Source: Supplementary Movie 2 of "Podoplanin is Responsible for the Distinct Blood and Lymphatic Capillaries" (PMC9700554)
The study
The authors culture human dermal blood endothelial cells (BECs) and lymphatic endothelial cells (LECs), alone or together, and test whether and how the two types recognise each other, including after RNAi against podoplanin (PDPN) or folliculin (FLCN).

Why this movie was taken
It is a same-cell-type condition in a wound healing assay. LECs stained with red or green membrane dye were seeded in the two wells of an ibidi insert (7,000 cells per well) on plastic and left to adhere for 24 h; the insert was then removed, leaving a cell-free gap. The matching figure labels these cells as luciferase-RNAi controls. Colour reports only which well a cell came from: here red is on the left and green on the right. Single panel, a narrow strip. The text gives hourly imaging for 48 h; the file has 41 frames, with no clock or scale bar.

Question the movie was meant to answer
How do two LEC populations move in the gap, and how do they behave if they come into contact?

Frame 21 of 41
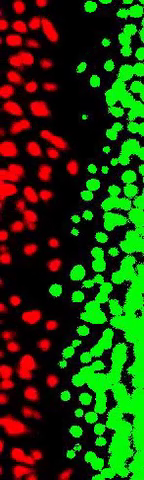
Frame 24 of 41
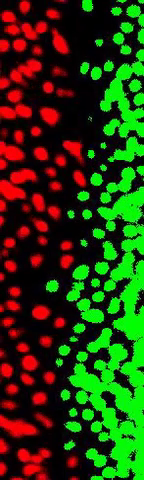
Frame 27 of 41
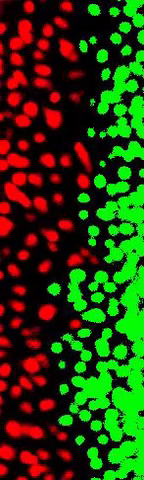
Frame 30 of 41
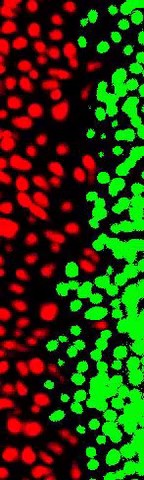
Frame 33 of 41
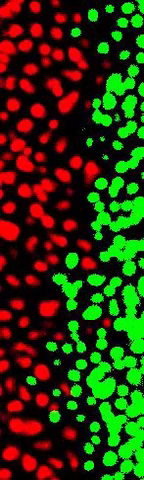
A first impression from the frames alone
Cells reverse and withdraw while opposite-well bodies are still separated. Frames: a very small right-well leader in the upper third advances until about frame 21, then turns back into its sheet while the nearest left-well body is still several body widths away. Two small right-well cells midway back out during frames 24-27, and one left-well cell does the reverse by frame 36. Elsewhere opposite-well bodies meet and stay together, so retreat is not the uniform response. Knowledge: contact inhibition of locomotion can act through thin lamellae this dye may not show. Inference: unseen lamellar contact, pull from same-well neighbours or a short-range soluble cue are all possible. Retreat in a same-type control matters because it sets the baseline for judging LEC-BEC repulsion.

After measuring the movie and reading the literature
Lymphatic cells turn back before visible contact
In one movie of two same-type lymphatic cell fronts closing a gap, three tracked leading cells turned back while their stained bodies were still apart, but the stain shows only the cell centres and the turning could not be tied to nearness rather than to time.

The cause of these reversals is untested. There is no one-sided gap, membrane label or rear-junction cut, and the one available test of nearness, comparing near and far leaders in the same frames, was negative (3 of 110 versus 2 of 105 windows, p=0.78).

The reversals themselves are real. In a wound assay with lymphatic cells on both sides, 3 of 3 named green leaders turn back with stained bodies still apart. The isolated upper one moves 18 px toward red, turns at frame 21 with the nearest red centroid 36 px and edge about 27 px away, withdraws 8 px and stalls. Two midway cells turn at frames 20-21 and 23, slightly earlier than described and closer to red (19-26 px), and withdraw further. A red cell probably does the reverse over frames 32-36, with uncertain identity. No bodies touch anywhere until frame 26. Drift cannot produce opposite reversals in two colours.

Pooled over the movie, advancing front cells reverse more often below 40 px (14 of 254 windows) than beyond (2 of 209), and the same holds in BEC:BEC (20 of 290 versus 2 of 137). But most near windows come late and most far ones early. Matched by frame, the difference disappears in all three measurable movies. Leaders also slow together at every distance around frames 20-23. So a front-wide slowdown with random turning remains a serious rival.

Separated bodies do not mean separated cells. The dye shows compact bodies 11-15 px wide, while same-sheet neighbours sit 20-23 px apart, upper quartile 26-30 px. Two of the three turns fall within that spacing, so hidden touching edges, hence ordinary contact inhibition, is my leading inference at about even odds. Boosted channels show no membrane. One farther turn, sampled hourly, cannot establish action at a distance.

The paper reports change of direction on first contact for LEC-BEC and contrasts it with same-type movies. It does not report these reversals. Fig. 5b shows this condition, with two time labels apparently swapped, and Fig. 5f scores overlap only. The modest lesson is that turning back also occurs in the LEC-LEC and BEC-BEC control movies examined, so turning by itself does not show LEC-BEC recognition; the overlap comparison does not rest on it.

The nearest paper opened describes same-type epithelial sheets reversing after collision, and homotypic contact inhibition is reviewed in a check. What is left as new is only the instance: three lymphatic leaders in one movie, reversing before their stained bodies meet.

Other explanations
Front-wide slowdown with random turning, about 30%. For: green leaders slow at every distance at once (35-60 px: 4.4 px per 2 frames at frames 16-19, 1.6 at 20-23), all-window retreat at frames 20-23 is 0.14 at 20-35 px and 0.13 at 35-60 px; frame-matched reversals do not differ. Against: front cells in movie 3 still advance late with the gap open, though movie clocks may differ.
Pull or recoil from own-well neighbours, about 10%. For: A rejoins its sheet, nearest own-well distance 32 -> 10 px by frame 26. Against: A was the most detached of the 3; no force or junction data.
Short-range soluble cue, about 7%. For: A's long turn distance and the non-local slowdown. Against: Fig. 3 finds no difference between same-type and other-type medium; that does not test a cue common to both or a local gradient.
Artefact (debris, threshold, identity swap), about 3% for the 3 green cells; higher for the red one. Drift is excluded by opposite directions.

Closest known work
Nearest: PMC9276766 (passages opened), same-type MDCK sheets in two colours; cells near the boundary reverse velocity shortly after collision. Same: two-colour homotypic fronts and reversal on meeting. Differs: epithelium, tissue-scale flow after contact. Left as new: only that 3 LEC leaders in one movie reverse before stained bodies meet.
PMC4761371 (passages opened): review of contact inhibition of locomotion; homotypic form known in several cell types, physical contact required. Passages read do not cover LECs.
PMC7757824 (passages opened): model of antagonistic monolayers; different cell types, one displaces the other.
PMC6589087, PMC4058079 (abstracts only): Eph-linked repulsion, heterotypic and cancer cells.
PMC9700554 (source). Two LEC-specific searches returned no homotypic LEC reversal paper; not proof of absence.

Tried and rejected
Proximity as the proven trigger: withdrawn. Pooled near-far contrast is positive in movies 0.046 (main) and 0.054 (movie 1) with intervals above 0, movie 3 interval includes 0, but frame-matched tests give p=0.78, 0.48, 0.47.
Stage drift: rejected (opposite directions).
Local distance as sole driver of slowing: unsupported here, though partial rho is 0.20 and 0.40 in movie 1 and 0.12 and 0.40 in movie 3 (green, red).
Boosted channels for lamellae: only block noise and colour-bleed outlines.
Band-wise arrival versus slowing: too noisy.
Long-reversal list: several identity swaps, not counted.
Movie 5 no baseline; movie 4 not tracked.

